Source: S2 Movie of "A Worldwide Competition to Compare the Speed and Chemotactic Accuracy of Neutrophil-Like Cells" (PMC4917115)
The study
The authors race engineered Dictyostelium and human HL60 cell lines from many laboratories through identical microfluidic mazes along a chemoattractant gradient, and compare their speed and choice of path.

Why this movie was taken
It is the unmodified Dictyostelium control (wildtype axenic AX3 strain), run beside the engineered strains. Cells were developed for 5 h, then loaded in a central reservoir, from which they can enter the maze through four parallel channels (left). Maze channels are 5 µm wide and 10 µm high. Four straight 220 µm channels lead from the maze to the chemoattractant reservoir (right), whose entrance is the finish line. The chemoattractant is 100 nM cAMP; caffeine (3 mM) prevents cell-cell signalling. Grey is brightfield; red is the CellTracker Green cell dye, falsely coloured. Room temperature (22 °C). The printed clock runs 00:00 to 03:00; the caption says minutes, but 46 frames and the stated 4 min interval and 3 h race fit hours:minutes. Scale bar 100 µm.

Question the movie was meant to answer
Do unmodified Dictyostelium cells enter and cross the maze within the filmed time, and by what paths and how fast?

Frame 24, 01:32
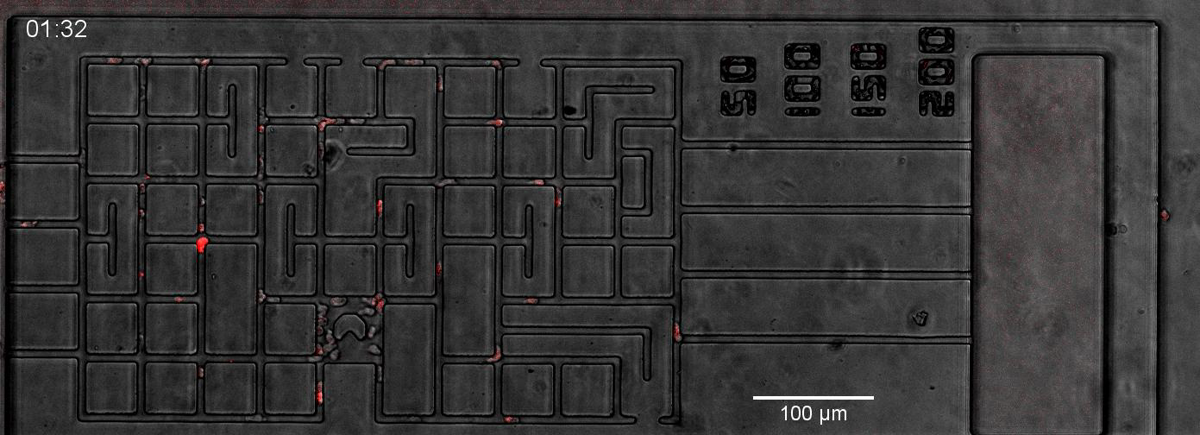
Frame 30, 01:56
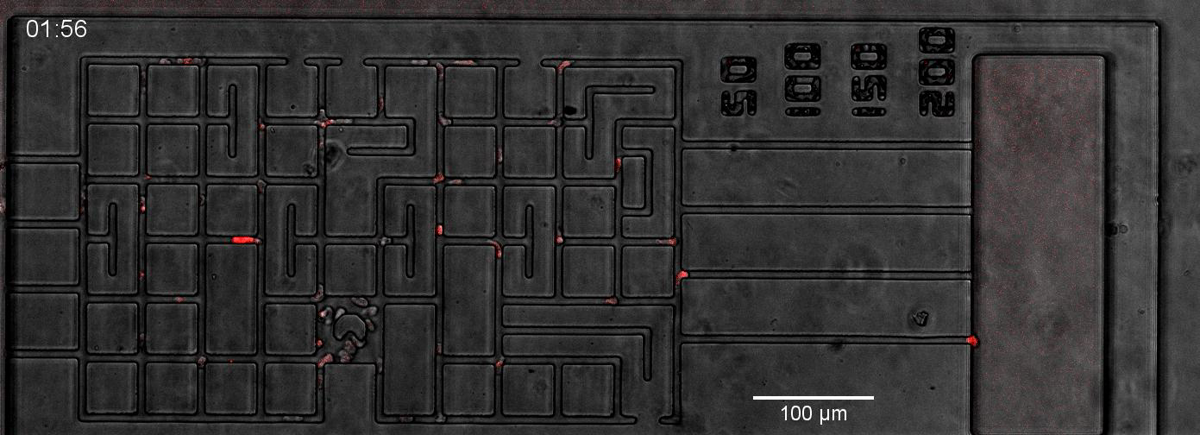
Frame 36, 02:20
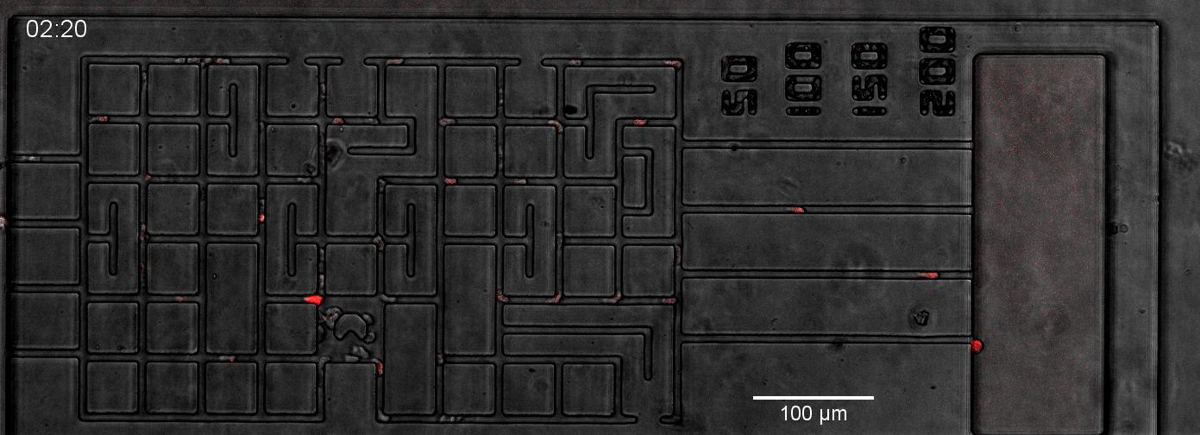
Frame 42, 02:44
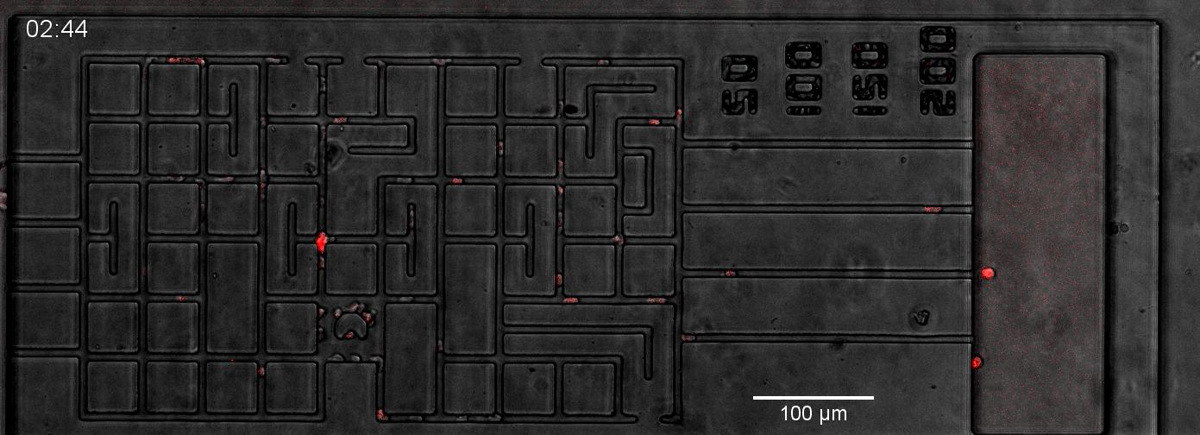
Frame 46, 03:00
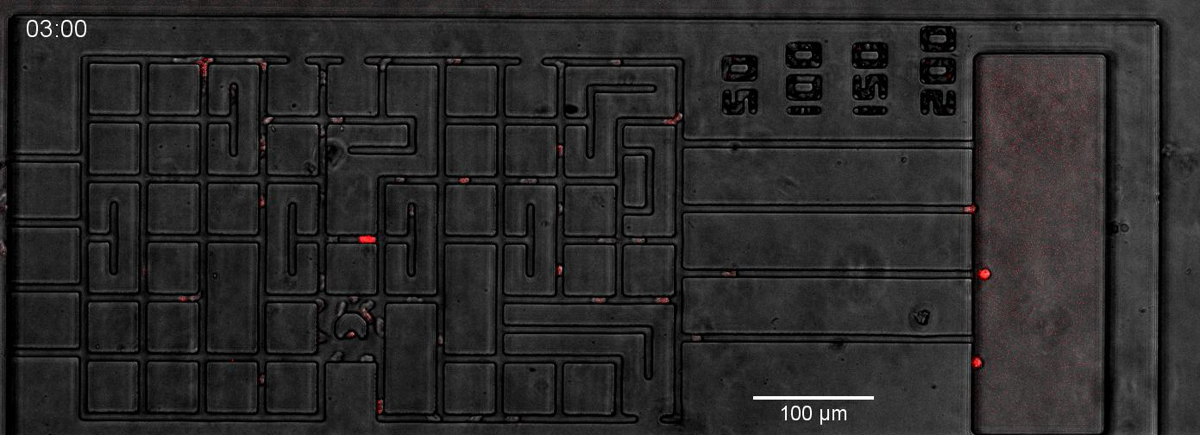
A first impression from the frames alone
Late followers reverse inside gradient-aligned channels, including one that backs up a whole block. Seen: an amoeba at the second column at 02:16 is midway back along the row at 02:20, at the first column at 02:24, and moving along that perpendicular channel by 02:28. That is about 40-50 µm away from the cAMP source at roughly 5 µm/min. One row pair away, an amoeba pokes a short way into a row toward the source at 02:24 and has slipped back to the column by 02:32. In the first 40 min the cells in these same rows appeared to move overwhelmingly forward. Inference: the migration seems to switch from a directed wave to a nearly undirected search behind it. That is what a self-depleted attractant would leave, but slow, poorly polarised stragglers would look the same.

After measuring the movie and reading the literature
A few lagging amoebae wander backwards near entrance
After the main wave of amoebae has moved deep into the maze, at least three of the few cells still in the first blocks by the entrance were seen going backwards for part or all of a block, while most moving cells further in kept heading toward the attractant.

What is untested comes first: nobody measured cAMP here, and the deciding experiments (non-degradable analogue, fresh cells loaded late) cannot be done on a movie. The cause stays open.

What is seen is solid but small. Both reversals named by the first reader are there. One cell backs along the second row from column 2 to column 1 in frames 35-37, about 39 um at 4.9 um/min, with sub-pixel drift. Another enters a row toward the source and retreats, frames 37-39. With one further short excursion, probably by that same cell, and an unlisted reversal in frames 16-22, I count four excursions by about three cells.

Following them changes the picture. The backing cell then climbs column 1 and rejoins the forward queue, a loop round one block. The unlisted cell runs back through the third row and is last seen at the reservoir end of an entry channel, an hour earlier. So reversal is not special to the last hour. 'Late follower' is not secure either: two cells meet at the junction just before the loop, and which one turned back is ambiguous.

Counting steps gives a suggestive, local effect. In the first two blocks forward/back steps are 36/8 early, then 1/3, 4/0 and 7/5; other thresholds end at 7/7 and 4/6. With 12 late moving steps the contrast gives p about 0.10, and the order is not a steady decline. Deeper, late steps stay forward, 12/1 and 27/6. So the reader's 'nearly undirected search' fails for the whole late population, and is only possible for the entrance blocks.

The engineered Team 12 movie also shows two backward cells, but its laggards mostly stall, with 51 of 55 steps near zero, and late bias is absent deeper too. The HL60 movies were not measured.

Depletion of cAMP by the wave would fit, and a directed front with undirected cells behind is published for this organism (PMC4794234). Weak imposed gradients in that corner, selection of poor cells, and cell contact, present just before 2 of 2 long reversals, fit as well. I cannot separate them.

The paper plots pooled down-gradient flux and wrong choices, assumes a fixed gradient, and does not split by time. What is left as new is a setting, not a mechanism: a minor case of a known kind and a caution about treating the gradient map as fixed.

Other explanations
(a) Weak imposed gradient, no depletion, about 30% (may coexist). For: the corner where cell 1 circles has pale, low-gradient edges in Fig 3a, and Fig 3d gives errors at small differences. Against: same rows ran forward early; case 4 was along a steep row (my colour reading).
(b) Poor stragglers, about 40% as contributor. For: cells sat for about an hour or more in column 2; those remaining are selected for poor performance; S1 laggards mostly stall. Against: the poke-and-retreat cell later climbs column 2 fast (f39-42), though that is one cell, with identity inferred across 4 min steps.
(c) Contact or crowding as trigger, about 25%. For: 2 of 2 long reversals in S2 start just after two cells meet at an occupied junction. Against: collisions without reversal were not counted, so no rate is known.
(d) Decay of the whole gradient, about 5%. Against: fluorescein monitored >6 h (authors' statement); deeper S2 cells forward to f46. In S1 deeper late bias is absent (1/2), which weakens this argument for S1.
(e) Drift or identity swap on the backward legs, about 5%: drift excluded; legs of cases 1 and 4 followable.

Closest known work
Nearest, opened at passages: PMC4794234, Tweedy 2016: directed leading wave, undirected cells behind, Dictyostelium with folate under agarose, plus cAMP chambers where degradation reshapes an imposed gradient. Same: directed front, less directed rear. Left as new here: only the setting, a cAMP maze with an imposed gradient, with a handful of backward runs near the entrance; the mechanism is not shown.
PMC7066204, opened at passages: at low attractant a small wave consumes it and leaves many cells behind.
PMC4992739 (abstract only): modelled local cAMP depletion by single cells.
PMC3773336, PMC5161303 (abstracts only): reversal on collision in one dimension.
A later study of Dictyostelium solving mazes with self-generated gradients is recalled from memory, not found by search and not read; it may cover this fully.

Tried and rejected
Drift: rejected. A nearly undirected search by the late population as a whole: rejected for S2, 12/1 and 27/6 forward/back deeper in the maze. Row y=240 f27-29: a cell backing out of a dead end, not counted. Dye intensity to identify which of two meeting cells became the reverser: inconclusive, 2669 then 0 in consecutive frames. First-pass counts at >6 px gave 3/7 in f32-38 but 11/3 in f39-46 and 0/4 in f18-24 for the first two blocks: the bias swings between small windows, against a settled undirected state.

